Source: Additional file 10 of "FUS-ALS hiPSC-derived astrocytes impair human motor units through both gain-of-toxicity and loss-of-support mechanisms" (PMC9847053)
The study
The authors grow human motor neurons and astrocytes, both made from induced pluripotent stem cells (hiPSCs), with myotubes from primary human myoblasts in two-compartment microfluidic devices. They ask how astrocytes carrying ALS mutations in FUS affect motor neurons and neuromuscular junctions, compared with gene-corrected (isogenic) controls.

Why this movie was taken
It is one of a set testing neuromuscular junction function in different pairings. Here the motor neurons carry FUS P525L and the astrocytes are the corrected control, P525P. Motor neurons and astrocytes sit on one side of microgrooves and myotubes on the other; motor neuron neurites can grow through. On day 28, one week after astrocytes were added, myotubes were loaded with the calcium dye Fluo-4 (green, brighter when calcium rises). By the method described, 50 mM KCl is added to the motor neuron/astrocyte compartment while the myotube compartment is filmed (confocal, 10X objective). Single panel; 51 frames. Frame interval, moment of KCl addition and scale are not given, and nothing is labelled in the frames.

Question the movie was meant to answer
Does Fluo-4 signal in the myotubes change when the motor neuron/astrocyte side is stimulated, and if so in which cells and when?

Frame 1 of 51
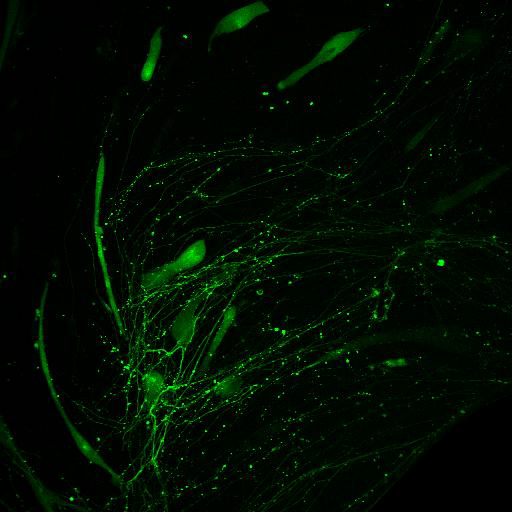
Human myotubes and the motor neuron neurites that have reached them share this compartment, and the experiment asks whether the two are functionally connected. The smooth, elongated or club-shaped cells are most likely myotubes. The fine beaded fibres that fan out and converge into a dense tangle over several of them are most likely neurites from FUS P525L motor neurons, whose cell bodies sit with the corrected astrocytes beyond the microgrooves. The neurites are visible too, so they have probably taken up Fluo-4, and their signal must be kept apart from that of the muscle.

At a working neuromuscular junction, a depolarised axon terminal takes in calcium and releases acetylcholine. Nicotinic receptors then depolarise the muscle membrane, and the sarcoplasmic reticulum releases calcium into the cytosol. KCl on the neuronal side should start this chain, provided it does not leak across and depolarise the myotubes directly.

The myotubes here show moderate, uneven Fluo-4 signal, consistent with rest, though the time of KCl addition is unknown. Differences between cells may reflect dye loading, thickness or focus as much as calcium. Several myotubes lie within the neurite tangle while others, farther off, have few visible neurites nearby; contact alone does not prove a working synapse.

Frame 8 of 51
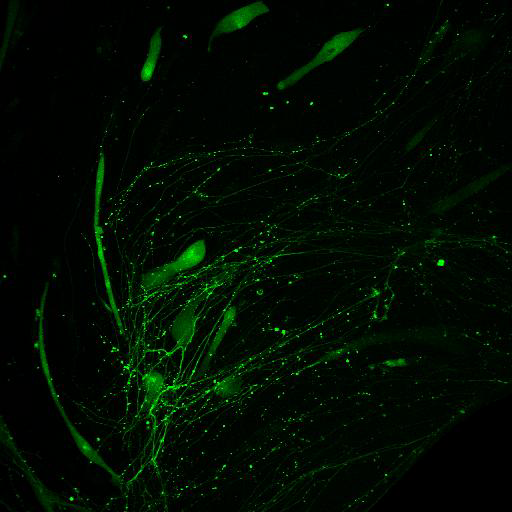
The myotubes keep their cytosolic calcium steady through these first eight frames. Neither those inside the neurite tangle nor those lying apart from it brighten beyond the flicker between frames, and none visibly shortens or twitches. The neurites also show no rise in Fluo-4 signal along their shafts or at their beads; if anything the finer ones look slightly fainter, which is more likely bleaching or a small focus change than a fall in calcium.

This stretch therefore works as a baseline. Because no myotube changes, the brightness differences between cells are stable over this interval, which fits differences in dye loading, thickness or resting calcium better than ongoing transients. Most likely KCl has not yet been added or has not yet acted on the axons. A failure of transmission is also possible, but without the time of addition this silence cannot be counted as a defect of the FUS P525L motor neurons.

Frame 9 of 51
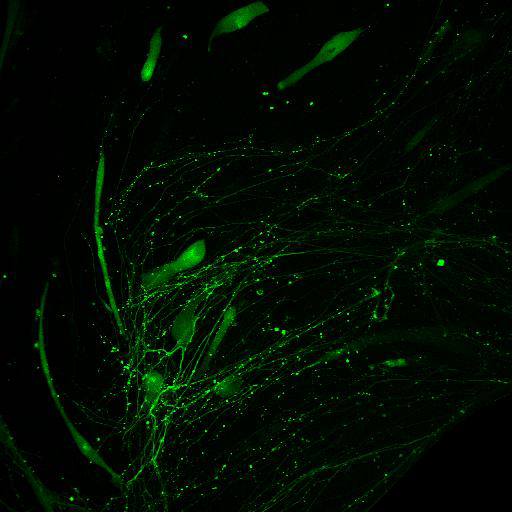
The first motor neuron neurites have begun to gain calcium, while the myotubes remain at rest. At frame 9 many fibres leading into the tangle gain about 3–4% in Fluo-4 signal, several times their earlier frame-to-frame variation, and the scattered fibres alongside them gain about 10% or more. The far end of the tangle, the uppermost fibres and the thick branched neurites over the rounded myotubes have not changed yet. The rise is too small to see easily by eye, but it follows whole fibres, so depolarisation has probably just reached the first axons.

No myotube, whether wrapped by neurites or lying apart from them, brightens beyond flicker, and none shortens. The quiet baseline therefore ends about here for the axons but not for the muscle. A few per cent of calcium entry along shafts says nothing yet about release at terminals.

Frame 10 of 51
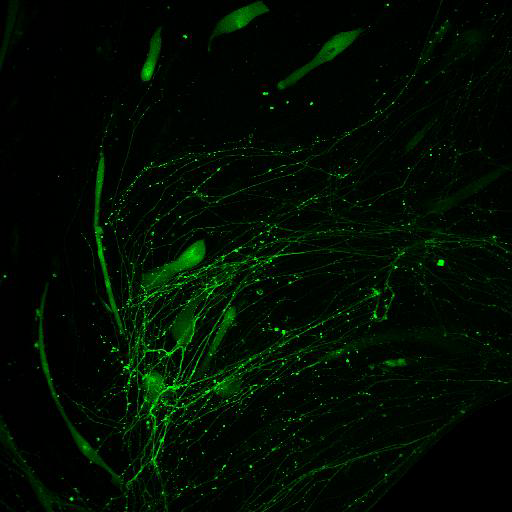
The motor neuron neurites are now clearly taking in calcium. By frame 10 the rise that had faintly begun at frame 9 extends to shafts throughout the network, roughly 10–20% above baseline, so many fibres that had shown mainly as rows of beads become continuous lines. The beads themselves gain only about 3%. A rise across many neurites within about two frames fits KCl having depolarised the motor neurons, with voltage-gated calcium channels opening along axons that carry or share the depolarisation. In other recordings of this set, including the myotube positive control, neurites also begin to brighten at about frames 9–10, so KCl was probably added around now.

The myotubes have not followed. None shortens, and several outside the densest fibres read 5–10% dimmer, which a small focus or fluid disturbance at addition could explain. In the positive control, by contrast, myotubes brighten about 1.5- to 3-fold within two frames. That argues against KCl leaking across here and depolarising the muscle directly. Whether the terminals release enough acetylcholine to excite the muscle is still open; a response may simply lag.

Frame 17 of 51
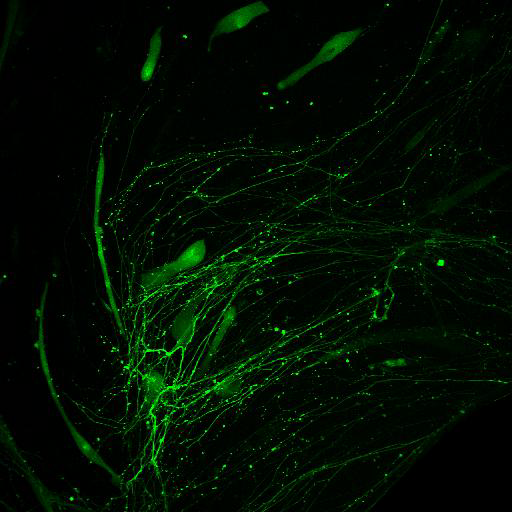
The motor neuron neurites hold their raised calcium, and the thick ones add to it, while the myotubes still do not respond. The long fibres entering the tangle reach about 35% above baseline by frame 12 and stay there. The thick branched neurites crossing the rounded myotubes climb steadily from frame 10, reaching about 30–50% above baseline at frame 17. A fine fibre beyond the upper end of the long, thin myotube also keeps rising. A gain that persists this long supports the frame 10 reading and fits steady depolarisation by KCl, with calcium entry outpacing its removal, better than a brief burst of action potentials. The slower rise of the thick neurites may reflect their smaller surface for their volume.

No myotube shows a transient or shortens. Those under neurites read up to about 17% brighter, gradually and in step with the fibres over them, while most outside remain a few per cent below baseline. Direct KCl leakage therefore remains unlikely. Calcium in the shafts does not prove release at terminals: these neurites may lack mature synapses on this muscle, transmission may be too weak, or brief transients may fall between frames.

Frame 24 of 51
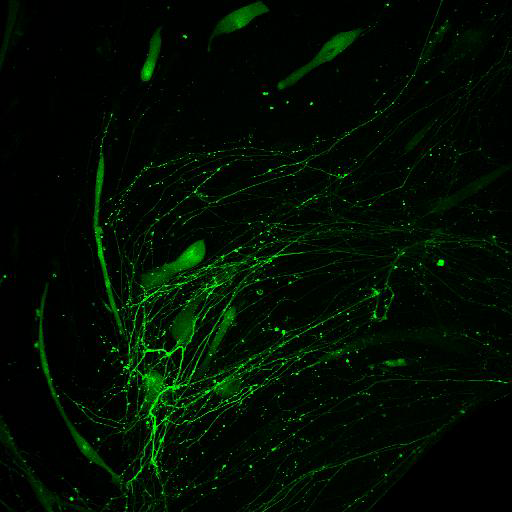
The motor neuron neurites have reached a plateau overall, with the first signs that different fibres are parting. The thick branched neurites over the rounded myotubes gain only a few per cent more by frame 24, holding about 40–55% above baseline. The long fibres entering the tangle peak around frame 19 and are just starting to slip back, while a fine fibre beyond the long, thin myotube is still rising, to about twice its baseline. A plateau fits maintained depolarisation, with calcium entry through channels that have not fully inactivated balanced by pumps, exchangers and mitochondria; that balance probably differs between processes.

The myotubes still show no transient and no shortening, whether under these neurites or far from them. Each further quiet frame makes a short synaptic lag less likely. A late response remains possible, because in the sister recording where both motor neurons and astrocytes carry FUS P525L, individual myotubes first brighten at about frames 22 and 34. Absent, weak or immature junctions are also possible, as are myotubes unable to respond; muscle excitability is not tested here.

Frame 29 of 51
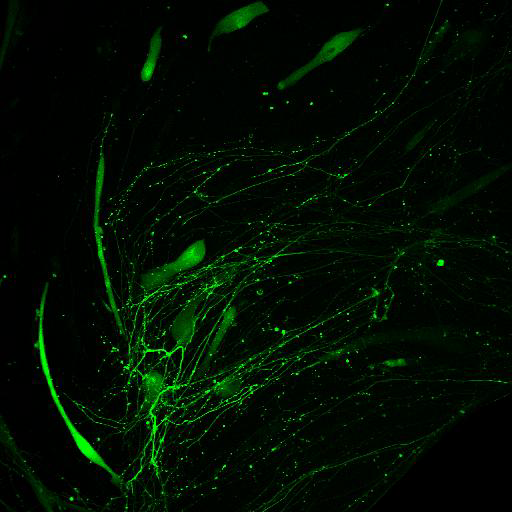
The first myotube responds: the long, curved cell at the edge of the neurite tangle releases calcium into its cytosol, while every other myotube stays at rest. It is quiet through frame 26, then its average Fluo-4 signal doubles by frame 27, falls partly at 28 and rises higher at 29. The rise spans nearly the whole cell within one frame, strongest in its belly and weaker toward the tip farther from the tangle. That fits a muscle action potential triggering release from the sarcoplasmic reticulum better than a slow calcium wave, though the frame interval is unknown. The dip and second rise suggest repeated release events, with incomplete calcium removal between them. The cell does not visibly shorten.

Fine neurites approach its flank and lower end, so synaptic drive is plausible, and KCl leakage should have affected neighbours too. However, the neurites show no new calcium rise at this moment: the thick ones are level and the long fibres are already declining. Human stem-cell-derived myotubes can also fire spontaneously (PMC4672046). The response comes well after the neurite rise, so the link between them remains unproven.

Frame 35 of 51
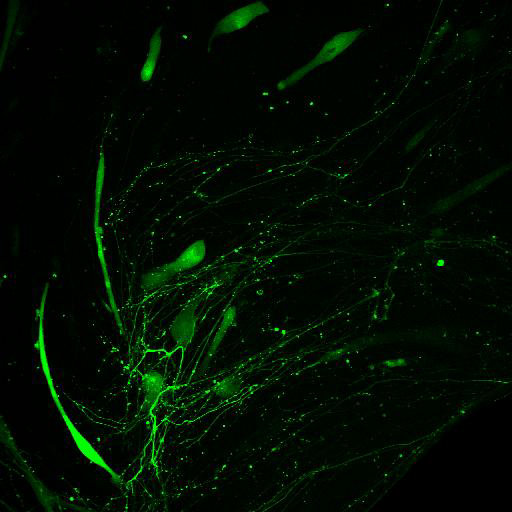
The curved myotube keeps releasing calcium in repeated bouts. Its Fluo-4 signal falls through frames 30 and 31, jumps back along most of the cell at 32, dips at 33, then climbs to its highest level so far at 34–35, about 2.6 times baseline. The fast rises and partial falls fit repeated excitation, each setting off release from the sarcoplasmic reticulum before pumps have cleared the last load, so calcium probably builds up. Its ends stay in place, so it does not visibly shorten; contractile machinery may be immature.

No other myotube shows such a transient, which continues to argue against general KCl leakage. The long thin neurites decline steadily up to frame 32 while the thick branched ones hold, so calcium in the thin ones may be falling, or their dye bleaching. The sharper drop at 33–35 is less informative: beads dim too, while several resting myotubes and dim cells at the field's edge brighten together, as a focus shift would produce. Muscle activity therefore does not track neurite calcium. Uneven transmitter release onto this cell is possible, but self-sustained firing explains the rhythm equally well without a receptor blocker to separate them.

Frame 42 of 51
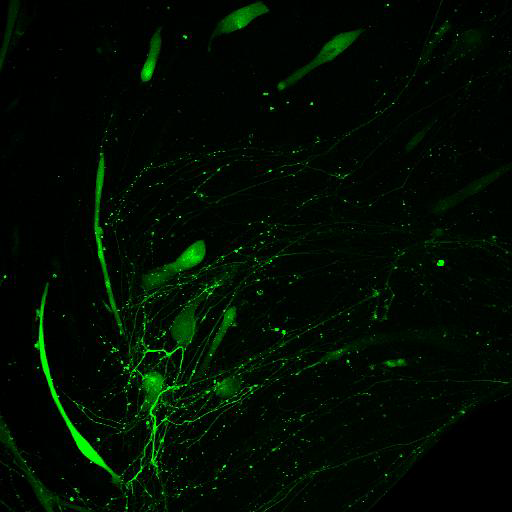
The curved myotube now oscillates on top of a high calcium level: it stays far above rest through frame 42, but its Fluo-4 signal falls by about 10% at frames 37, 39 and 41 and recovers fully at 38, 40 and 42. In its unsaturated parts the falls are nearer 15%. No other cell shares this rhythm, so it belongs to the myotube. Repeated releases are probably only partly cleared by SERCA pumps and membrane extrusion before the next arrives. The alternate-frame pattern may under-sample a faster rhythm, and saturation over about a fifth of the cell hides part of its size. Its ends still do not draw in, so high calcium is not producing visible contraction.

No other myotube shows a comparable transient. Some resting myotubes and dim cells at the field's edge stay brighter than at the start, a gain that appeared when focus probably shifted. The long thin neurites fade further, now below their starting signal, and the thick branched ones have begun to dim. Continued release in one cell as neurite signal declines does not look closely driven by the axons. Self-sustained firing or prolonged depolarisation of this myotube is equally plausible, and synaptic triggering remains untested.

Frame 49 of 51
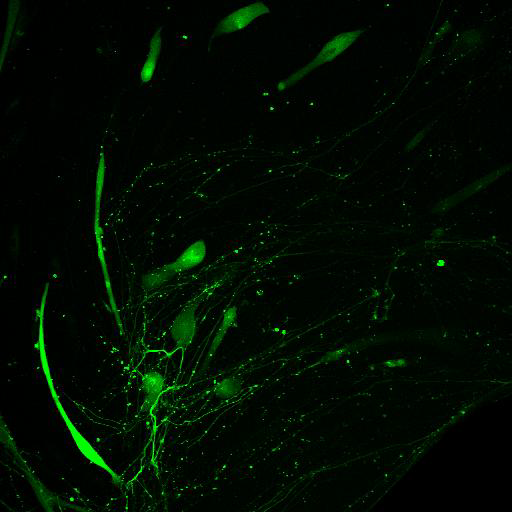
The curved myotube still holds its cytosolic calcium high through frame 49, with no return toward rest, while its tapered ends and swollen belly keep their positions. Smaller falls continue, clearest at frame 44 and less regular afterwards, so it is probably still releasing calcium in bouts that leave little time for clearance. Saturation again hides part of their depth. In other muscle preparations, nicotinic receptors desensitise during continuous acetylcholine exposure (PMC8366537). Activity this persistent is therefore probably maintained at least partly by the myotube itself, through repeated firing, lasting depolarisation or slow clearance, even if a synapse started it.

No other myotube shows a transient, including those wrapped by neurites. Dim cells at the field's edge have gained about 60% since the start, but slowly and together, alongside fading beads, which fits continuing focus drift better than excitation. The thin neurites lie well below their starting signal, and the thick branched ones have lost about half or more of their earlier gain, so calcium is probably falling in both, with bleaching and focus contributing. So far, one visible myotube has responded strongly, well after the neurite rise. That is compatible with sparse functional innervation, but one cell cannot separate this from spontaneous activity or establish an effect of FUS P525L.

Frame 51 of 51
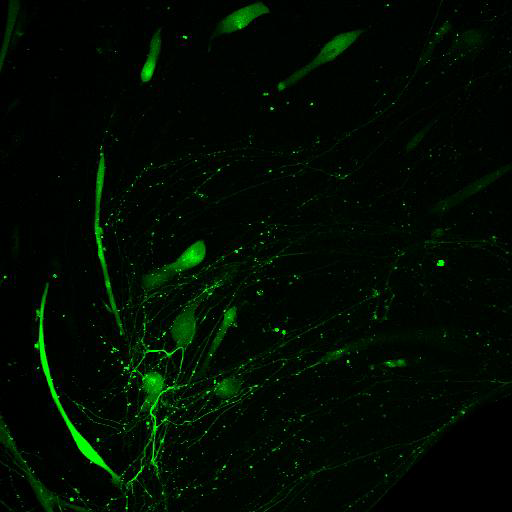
The curved myotube ends the movie with its cytosolic calcium still high along most of its length, about 2.7 times baseline even with its brightest parts saturated. Small fluctuations continue, but there is no sustained recovery and no shortening through frame 51, so clearance has not overtaken calcium release or entry while we can watch. No other myotube has joined it with a transient. The thick branched neurites remain only about 20% above their starting signal, and the thin ones are faint and beaded.

Over the whole recording, the neurites brighten from frames 9–10, and one visible myotube responds strongly from frame 27, in bouts that build into a high, still fluctuating level. That order is compatible with motor neurons driving one muscle cell through a sparse connection, while most myotubes, even heavily contacted ones, show no transient. It does not prove transmission: KCl addition is inferred from the neurite rise, no receptor blocker was used here, and spontaneous firing remains possible. Whether FUS P525L motor neurons limit the response despite corrected astrocytes can only be judged across many fields of each pairing.

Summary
KCl should depolarise the motor neurons, letting calcium into their axons so that terminals release acetylcholine. The myotube would then fire and release calcium from its sarcoplasmic reticulum, which Fluo-4 reports. Myotubes and neurites stay steady through frame 8. Some neurites brighten faintly at frame 9 and shafts throughout the network by frame 10, which suggests that depolarisation has reached the axons. Long fibres level off by frame 12, and the thick branched neurites climb to about 40–55% above baseline by frame 24, while no myotube responds. By frame 27 the long curved myotube at the edge of the neurite tangle doubles its signal along most of its length, probably through an action potential. It rises in bouts to frame 35, then stays high to frame 51 with continuing partial falls and no visible shortening, so release keeps ahead of clearance. The other myotubes show no comparable transient. Long thin neurites decline from about frame 22 and thick ones later, from about frame 35; a focus shift around frames 33–36 exaggerates the late fading and slightly brightens several resting myotubes. The frame interval is unknown, so these delays cannot be converted to seconds.

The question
The movie answers this partly. Fluo-4 signal does change in muscle: one visible myotube, the curved one, is quiet through frame 26, doubles by frame 27 and fluctuates at a high level to frame 51. The others show no transient, including those deep in the neurite tangle (compare frames 24, 42 and 51). KCl addition is unmarked, but neurites in sister recordings also start to brighten at about frames 9–10, so stimulation probably came then, some 17 frames before the muscle response. Whether it caused that response is not shown. One responder could reflect sparse innervation or spontaneous firing. General KCl leakage is less likely, since in the positive control myotubes brighten about 1.5- to 3-fold within two frames. No receptor blocker was used here; in a similar human co-culture, tubocurarine blocked myotube responses to motor neuron stimulation but not spontaneous activity in myotubes grown alone (PMC13759529). An effect of FUS P525L cannot be judged from this movie alone.

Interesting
1. The curved myotube stays high and keeps oscillating (frames 27–51) without shortening, whereas the responding myotubes measured in sister recordings of the all-corrected pairing, the all-mutant pairing and mutant motor neurons alone fall back toward baseline within roughly 5–12 frames. It may fire repeatedly or clear calcium poorly, while its contractile apparatus is immature or restrained. I am confident of the persistence and the oscillation, less so of the cause, because saturation hides their full size and the frames may under-sample the rhythm. Faster imaging with a lower-affinity dye, tubocurarine added during the high phase, and sarcomere staining would test this.

2. Myotubes under dense neurites show no transient while one at the edge responds. Contact may not predict transmission, or the silent cells may be inexcitable. The pattern is clear, but it comes from one field. Acetylcholine applied to the muscle, then staining for receptor clusters and presynaptic markers in the same cells, would separate these.

3. Thick branched neurites hold raised signal after long thin ones have begun to fade (frames 22–35), and end about 20% above baseline while the thin ones end well below it. Processes may differ in calcium entry or clearance, or the thin ones may be under stress. Bleaching contributes possibly throughout and focus probably after frame 33, so I am unsure. A ratiometric indicator and an unstimulated control would test this.

